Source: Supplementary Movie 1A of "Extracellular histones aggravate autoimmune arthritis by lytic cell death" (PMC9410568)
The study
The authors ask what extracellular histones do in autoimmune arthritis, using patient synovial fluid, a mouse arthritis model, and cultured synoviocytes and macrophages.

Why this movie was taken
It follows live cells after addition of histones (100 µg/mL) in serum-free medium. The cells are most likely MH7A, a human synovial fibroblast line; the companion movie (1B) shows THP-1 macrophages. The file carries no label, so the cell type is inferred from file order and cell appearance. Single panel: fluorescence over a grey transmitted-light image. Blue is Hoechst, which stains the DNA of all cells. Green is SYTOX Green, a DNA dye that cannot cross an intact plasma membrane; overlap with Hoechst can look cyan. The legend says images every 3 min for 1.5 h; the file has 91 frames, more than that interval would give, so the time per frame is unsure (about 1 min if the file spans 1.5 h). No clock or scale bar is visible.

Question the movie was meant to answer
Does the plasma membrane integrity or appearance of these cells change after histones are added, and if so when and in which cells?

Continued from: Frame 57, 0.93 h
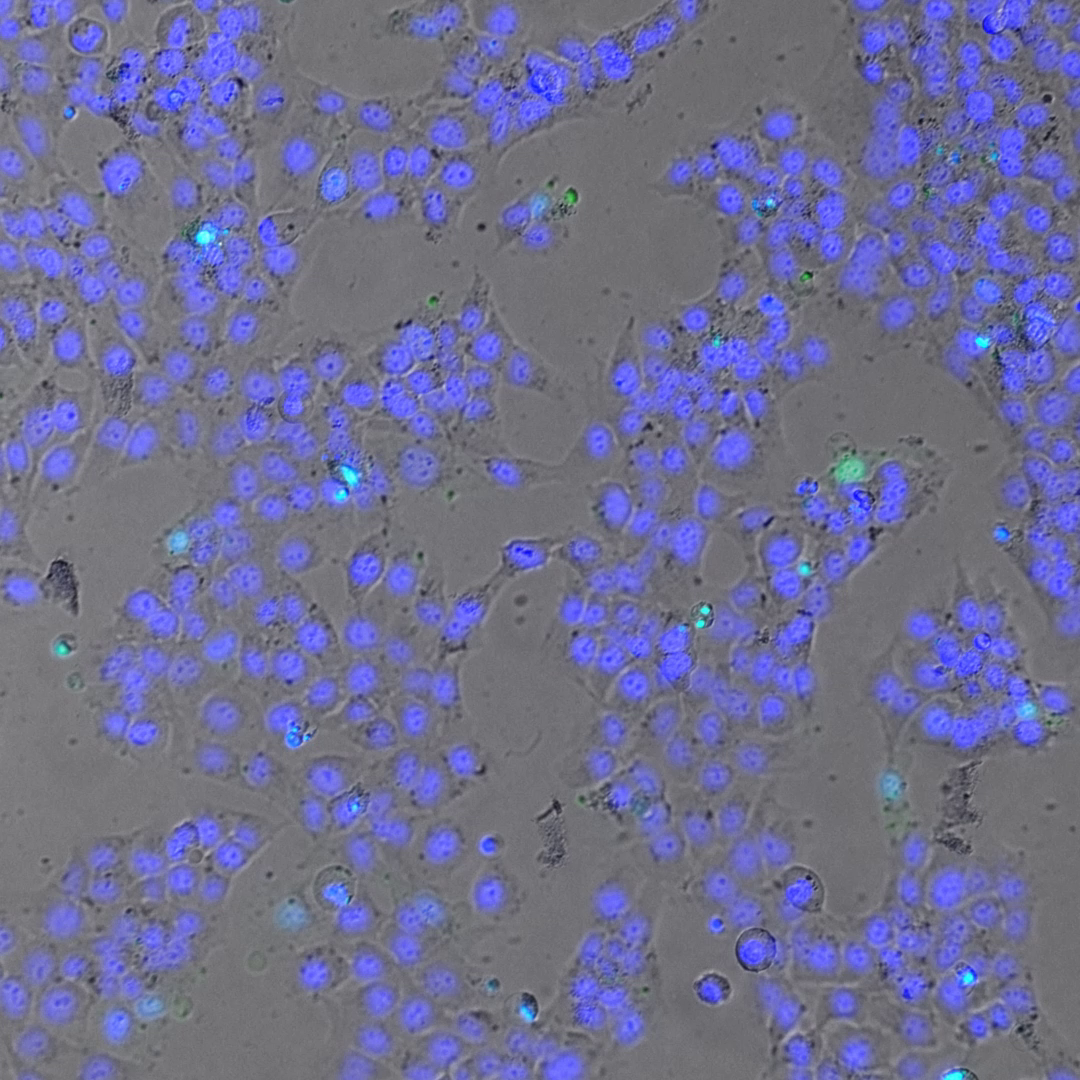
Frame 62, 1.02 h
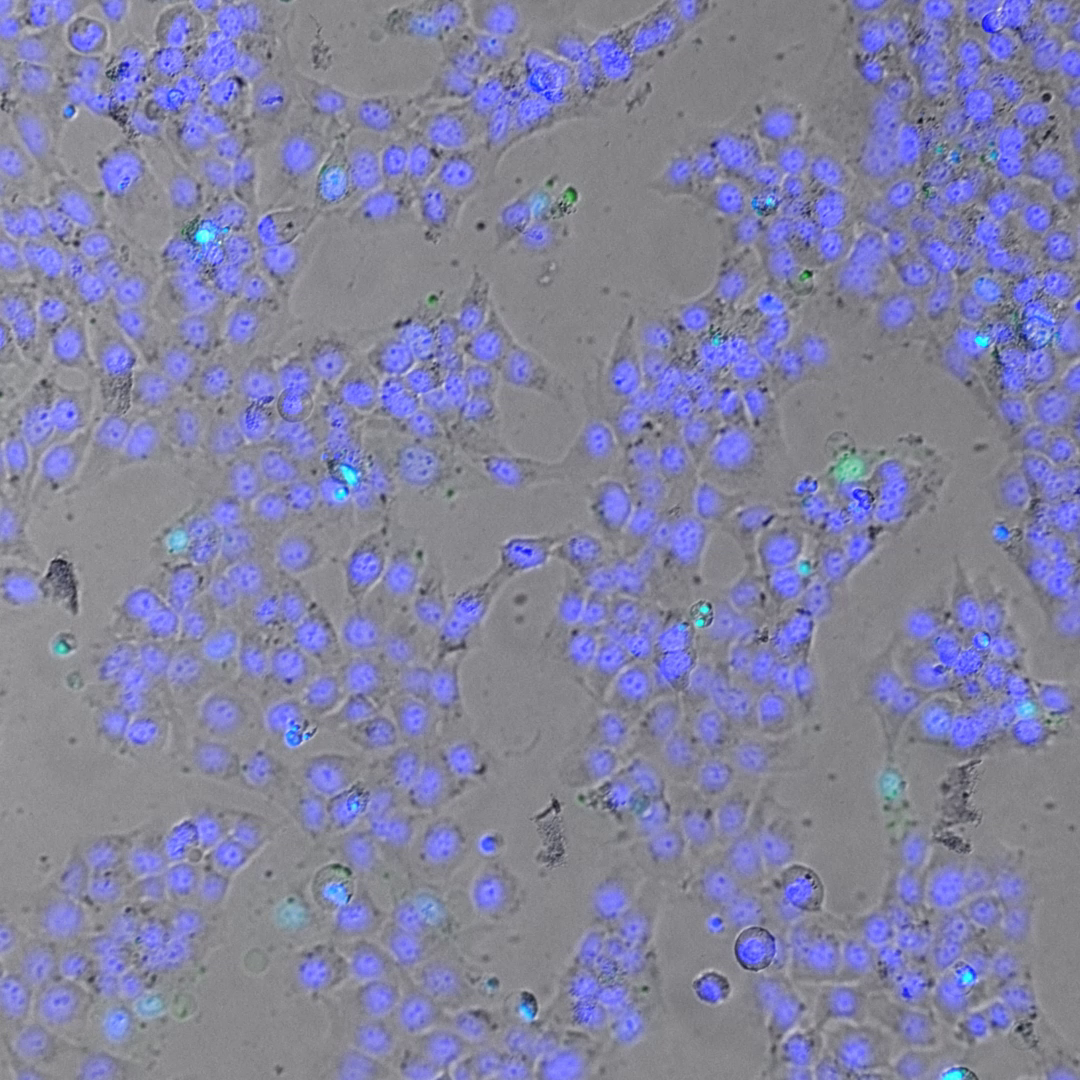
Membrane failure keeps advancing among the synoviocytes, more by deepening leakage in cells already affected than by a burst of new deaths. Whole nuclei in the lower sheets load more SYTOX as their Hoechst signal pales. The elongated cell in the upper sheet, which has leaked slowly since about 0.45 h, loads further, and a rim of its cytoplasm now carries signal, probably dye on RNA. A large pale nucleus farther down begins to shift faintly toward SYTOX. Both keep their size and position, consistent with unrepaired leakage rather than nuclear collapse.

The rounded, possibly mitotic cell in the lower sheets also labels a cap of cytoplasm beside its chromatin by about 0.97-1.02 h, so its leak is no longer only detectable at the DNA. In the dense upper island, granular material within a large refractile rounded group starts to take up SYTOX over the same minutes.

The first permeabilised cell keeps its bleb without obvious growth or rupture. Its swelling has probably slowed as ion and osmotic gradients run down, although the membrane stays leaky. The bulge beside the leaking nucleus in the lower sheet also persists.

A small condensed body in the compact island gains SYTOX by 1.02 h, more likely dying material becoming leaky than a newly failing healthy cell. Most synoviocytes remain spread and sealed.

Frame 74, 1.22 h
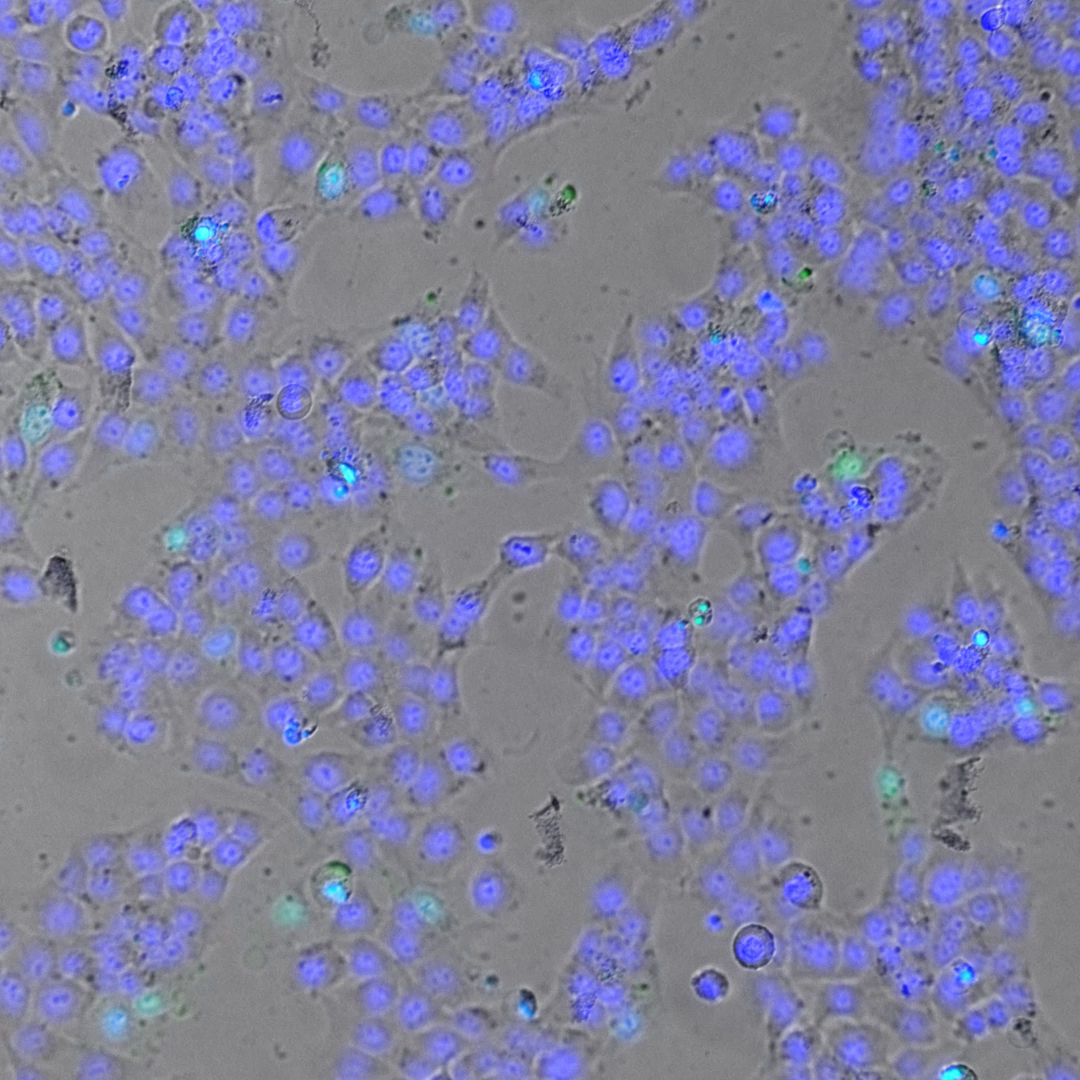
Plasma membrane failure now reaches more synoviocytes, still scattered among sealed neighbours. A large nucleus near the left edge of the sheet carries only Hoechst at 1.02 h but is clearly SYTOX-positive by about 1.15 h. Its granular cytoplasm also gains a faint signal, probably dye bound to RNA, so this cell seems to have leaked faster than most. A nucleus in the compact island and one near the bottom of the field also become positive, and two in the dense central cluster pale faintly toward SYTOX.

These nuclei stay whole and in place, again favouring lytic permeabilisation. Cells already leaking, including the elongated one and the large pale one, load more dye, so their membranes remain unsealed. A new thin-walled, SYTOX-negative bubble forms in the dense upper island from about 1.03-1.12 h, next to a compact, already SYTOX-positive body, and is probably a bleb from the dying cell there. The first permeabilised cell's bleb persists without clear growth, supporting an osmotic standstill after its earlier swelling.

Most synoviocytes remain attached and SYTOX-negative. The delayed, staggered failures fit accumulating damage that overcomes repair at different times, though serum withdrawal could contribute.

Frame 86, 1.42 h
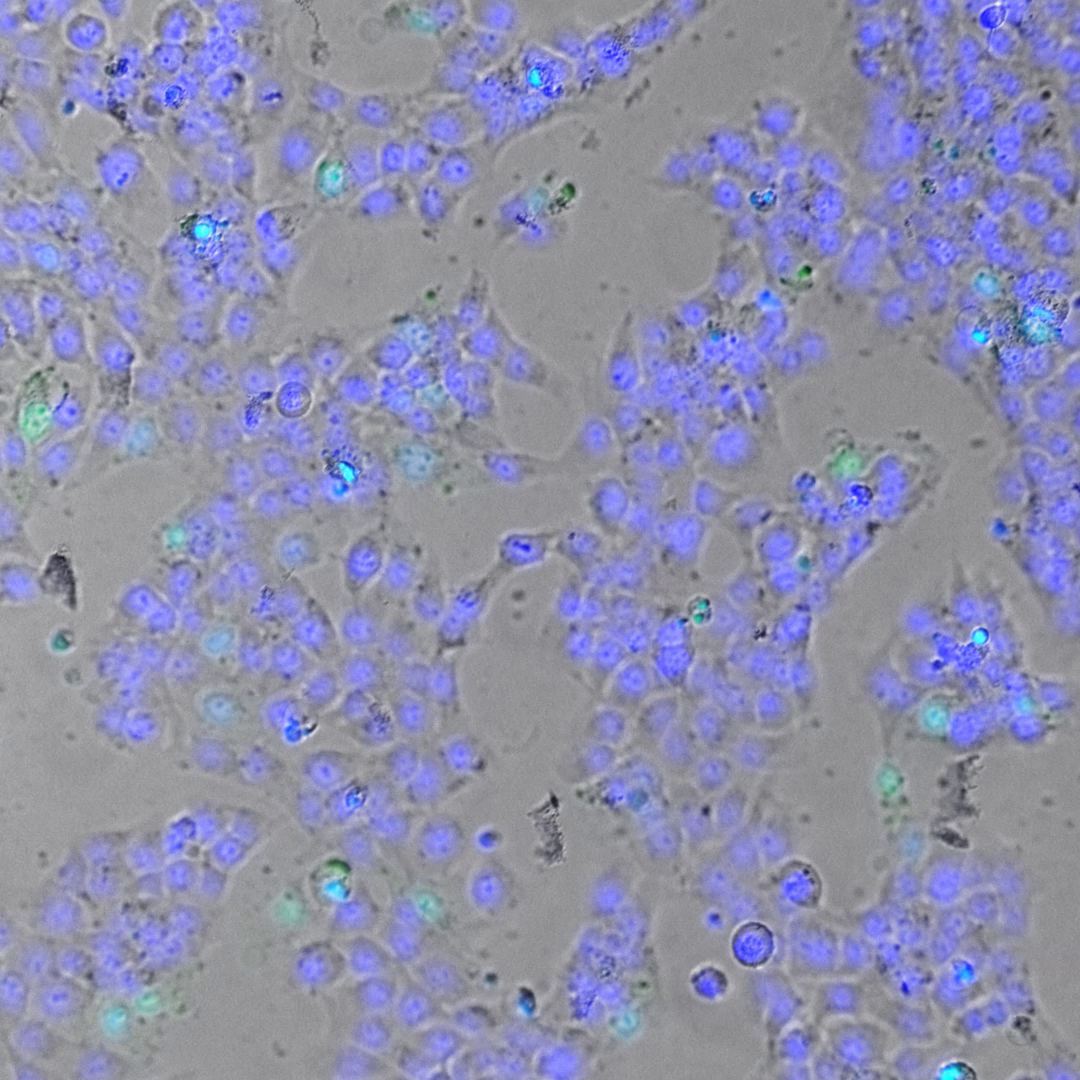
Plasma membranes continue to fail one synoviocyte at a time, with no sign of a synchronous wave. In the left-hand sheets, one large nucleus that carried only Hoechst begins admitting SYTOX around 1.35-1.38 h, and another nearby pales toward SYTOX by 1.42 h. A nucleus just below the SYTOX-positive elongated cell near the compact island also turns positive. All three stay whole and in place, as expected of lytic permeabilisation rather than apoptotic fragmentation.

The fast-leaking cell at the left edge loads further, its nucleus shifting strongly to SYTOX by about 1.32 h while its granular cytoplasm stays labelled. That supports dye reaching cytoplasmic RNA through a large, unrepaired breach. Slower cells gain only modest signal, so leak size probably varies from cell to cell.

The first permeabilised cell keeps its bubble without clear growth. Most synoviocytes still exclude SYTOX and remain spread, so damage by about 85 minutes is delayed and partial; without a control, its share due to histones is unresolved.

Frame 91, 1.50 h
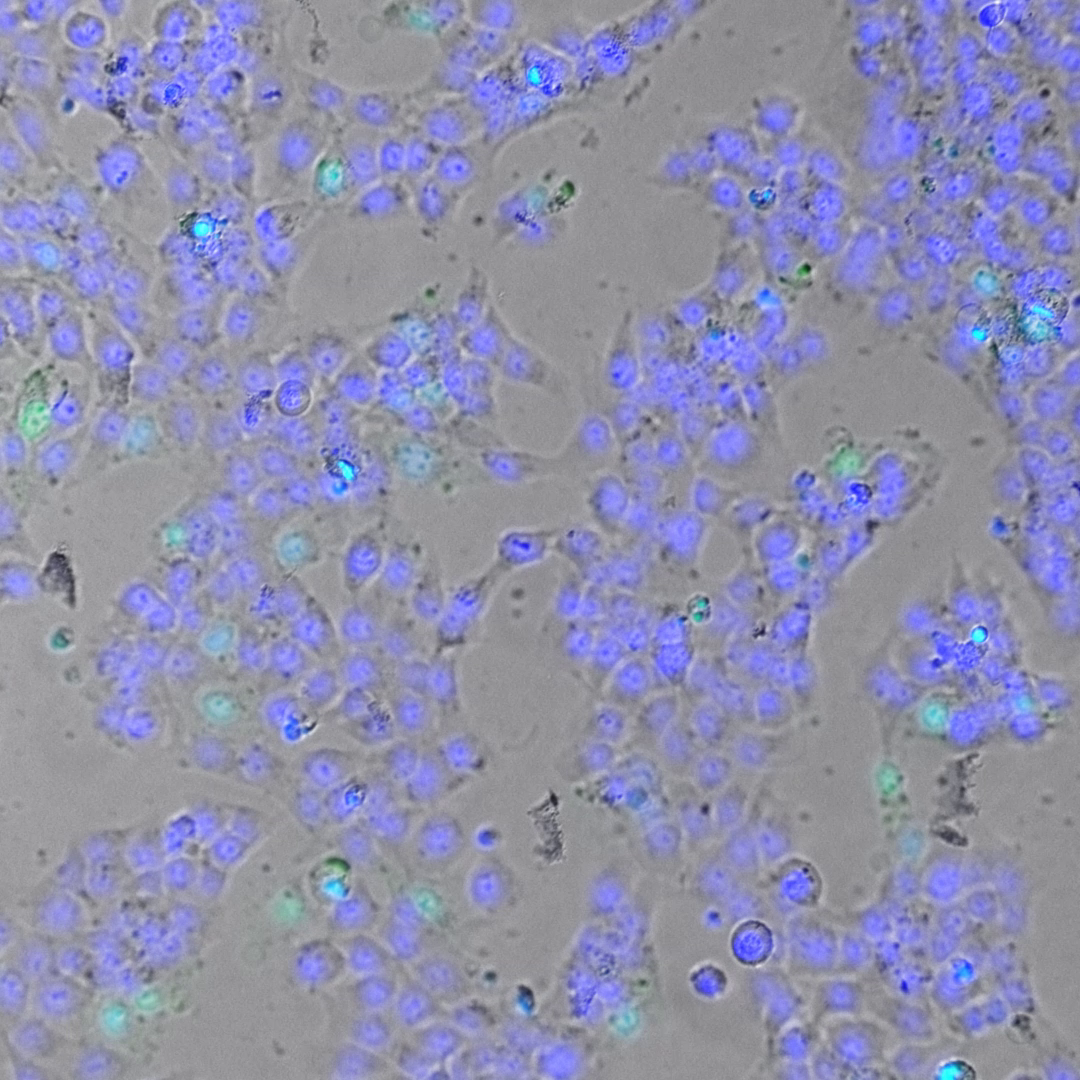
Plasma membranes keep failing in scattered synoviocytes to the end of the movie. One large oval nucleus within a sheet, only slightly pale at 1.42 h, shifts clearly toward SYTOX over about five minutes, while a nucleus in the elongated upper strand of cells loads further. In the dense upper island, a nucleus just below the SYTOX-positive granular cluster begins admitting dye. These nuclei stay whole and in place, again fitting leaks that are not resealed.

Beside that granular cluster, a bar of condensed chromatin inside a rounded, granular cell loads more SYTOX. Its shape may be a metaphase plate, although a compacted dying nucleus seen edge-on is possible. The thin-walled bubble on the other side of the cluster, there since about 1.1 h, persists, as does the first permeabilised cell's bleb, neither clearly growing.

By about 1.5 h, most synoviocytes remain spread and SYTOX-negative, with about thirty of roughly 450 initially sealed nuclei now positive. The movie thus shows delayed, asynchronous, mostly lytic-looking permeabilisation of a minority, rather than immediate lysis. Accumulating histone damage outrunning repair could explain this, but serum withdrawal or light stress cannot be excluded without a control.

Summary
These adherent cells, probably MH7A synovial fibroblasts, rely on sealed plasma membranes to hold ion gradients and exclude SYTOX Green. In endothelial cells, histones bind anionic membrane lipids, cause blebbing and permeabilise a subset of cells, some of which reseal (PMC12338662). Here nearly all cells stayed sealed through 0.33 h, and early SYTOX signal came mainly from condensed bodies and debris. A few cells blebbed first: the first to leak clearly budded at about 0.17 h, admitted dye around 0.43-0.47 h and carried a nucleus-wide bleb by about 0.70 h. At least six nuclei were leaking by 0.73 h, and scattered failures accumulated to about thirty of roughly 450 initially sealed nuclei by 1.50 h. Affected nuclei mostly stayed whole and in place, loading SYTOX while Hoechst paled, which fits lytic permeabilisation without effective resealing. Most cells remained spread and SYTOX-negative. Accumulating damage that overcomes repair at different times could explain the delay, but the movie does not show that mechanism. Times assume about 1 min per frame.

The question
The movie answers partly. Membrane integrity changes after a delay, in a minority of cells: compare the mostly sealed cells at 0.00 and 0.33 h with the first failures by 0.53-0.73 h and the more numerous SYTOX-positive nuclei at 1.22 and 1.50 h. Failing cells are scattered through sheets and island edges beside sealed neighbours. A few bleb, in at least two cases before dye entry, whereas general changes in contrast, including apparent cell thickening, are confounded by focus. There is no mass lysis or sheet detachment. In the companion movie, probably THP-1 macrophages, SYTOX covers about a quarter of the Hoechst-stained area by the same frame as 0.23 h here and about 70% at the end, against about 1% and 6% in this movie, so these cells are far more resistant if the two exposures match. Neither movie is an untreated control, so death cannot be apportioned between histones, serum withdrawal and light or dye stress. Cell identity, exact histone exposure time and frame interval are also uncertain.

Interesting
1. Leaking cells have larger nuclei: their median projected area at the start is about 25% above that of cells that stay sealed. Large, spread or polyploid cells might bind more histone or repair less well. Confidence is low to moderate, because touching nuclei are hard to separate and other large nuclei stay sealed. Test by measuring DNA content and cell area before treatment against time of SYTOX entry.

2. Blebs precede dye entry: by about 15 minutes in the first cell to leak clearly, by about half an hour in a lower-sheet cell, and perhaps in the isolated trio. The first bleb swells further as dye enters, then stops. Cortical detachment may thus come before leaks large enough for SYTOX, with osmotic swelling following until gradients collapse. Confidence is moderate for the order, low for the cause. Test with membrane, actin and calcium reporters, and with large osmoprotectants.

3. Dark, DNA-poor clumps settle at about 0.12, 0.23 and 0.33 h, and granular deposits later lie over some cells. They might be histone aggregates that concentrate local exposure or deplete soluble histone. Contact is not enough to kill: the cell beside the first clump stays sealed to the end, and the deposit on the trio lands after a bulge had formed there. Confidence is low, because debris is possible. Test with fluorescent histones, cell-free medium and histone prepared without aggregates.

